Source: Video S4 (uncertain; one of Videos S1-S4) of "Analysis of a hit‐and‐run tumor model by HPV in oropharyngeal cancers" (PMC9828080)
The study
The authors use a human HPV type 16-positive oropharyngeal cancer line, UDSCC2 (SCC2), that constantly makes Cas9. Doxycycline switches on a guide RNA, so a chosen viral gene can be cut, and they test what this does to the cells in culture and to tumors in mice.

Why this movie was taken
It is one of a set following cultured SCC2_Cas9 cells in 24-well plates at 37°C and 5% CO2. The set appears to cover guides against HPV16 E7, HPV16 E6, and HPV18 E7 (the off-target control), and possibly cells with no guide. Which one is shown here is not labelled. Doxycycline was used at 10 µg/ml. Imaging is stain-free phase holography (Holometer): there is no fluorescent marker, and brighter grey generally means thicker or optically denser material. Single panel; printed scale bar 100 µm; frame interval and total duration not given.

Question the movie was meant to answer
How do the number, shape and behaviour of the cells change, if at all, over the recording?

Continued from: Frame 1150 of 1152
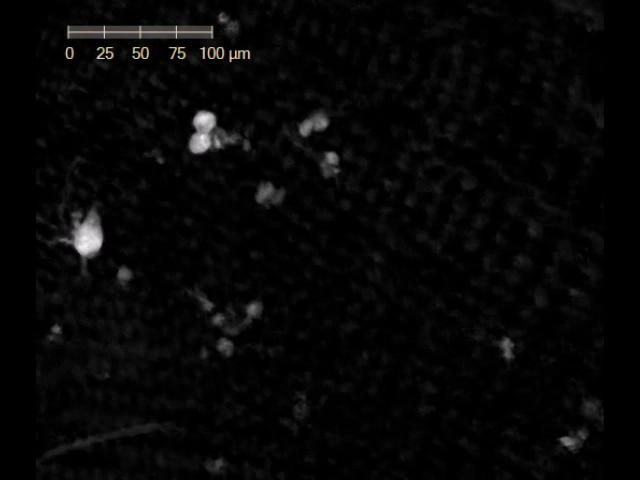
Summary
These HPV16-positive carcinoma cells normally depend on E6 and E7 to suppress p53 and RB control, and on actomyosin and adhesions to spread and divide. No clock or frame interval is given, so times are frame numbers. About ten sparse cells or cell-like bodies began the recording. Through frame 52 they rounded, respread, blebbed, rolled over one another and made contacts that did not last. The left cluster probably divided near frame 105 and again between about 181 and 205, and the far-left cell divided at about 145. No division was resolved afterwards. The upper-right pair began shedding pieces before 277 and shrank to small knobs by 421. A disc-like cell of the left cluster collapsed near 310, the spindle cell lost over half its optical thickness near 540, and the large isolated cell, dense and round since about 421, lost half of its own near 965, probably dying. The far-left daughters joined into one body near 510, which spread to about 55 µm by 907, then contracted to about 21 µm wide and 34 µm long while still protruding at 1150. In the left cluster, two dense spheres and a pale companion kept tumbling without forming an island.

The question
The movie answers this partly. The number of cells rose briefly through early division (frames 105 to 205), but there was no sustained growth, and by frame 1150 only three optically dense bodies remained among dim remnants. Shape moved from a mixture of rounded and partly spread cells (1, 49) towards compact spheres and remnants (565, 967), with the far-left cell the main exception. Behaviour moved from probing and division to jostling, blebbing and probable death. Exact counts are unreliable because cells overlap and thin cells may be undetectable. Three companion recordings from the same paper, whose guides are also unlabelled, expand about five- to tenfold in covered area over the same number of frames, while this one barely changes; but they start with roughly twice the cell cover or more. In other HPV16-positive lines, cutting E7 restored pRb and caused apoptosis (PMC4127252), so the outcome fits oncogene loss, yet poor survival at low density cannot be separated from it here.

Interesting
First, the far-left daughters became one apparent body near frame 510 without losing optical thickness, and that body then grew without dividing: by the end its total was about 2.5 times that of the parent before division, while the isolated cell stayed nearly constant until its collapse. Growth uncoupled from division is fairly likely; whether it began with failed cytokinesis, fusion or overlap is unknown. Nuclear and membrane markers and a DNA-content stain would count nuclei, reveal a boundary and test for polyploidy.

Second, the isolated cell stayed round for hundreds of frames, then abruptly lost half its optical thickness without dividing or broadening (about 421 to 965). Death is fairly likely; whether mitotic arrest, apoptosis or detachment preceded it is unknown. A histone reporter, annexin V, a caspase reporter and a membrane-impermeant dye would distinguish these, alongside p53 and RB readouts.

Third, the pale cell repeatedly circled its neighbours, alternating between ragged and rounded views (421 to 1150), but it largely stopped while its trailing piece touched the collapsed isolated cell (about 999 to 1047) and swung again once that contact was lost. Passive tumbling on a tether is therefore likelier than crawling, though whether the cell was alive is uncertain. Midbody, tubulin and E-cadherin labelling with a viability dye would test this. Cutting the tether with a laser should let the pale cell float free.

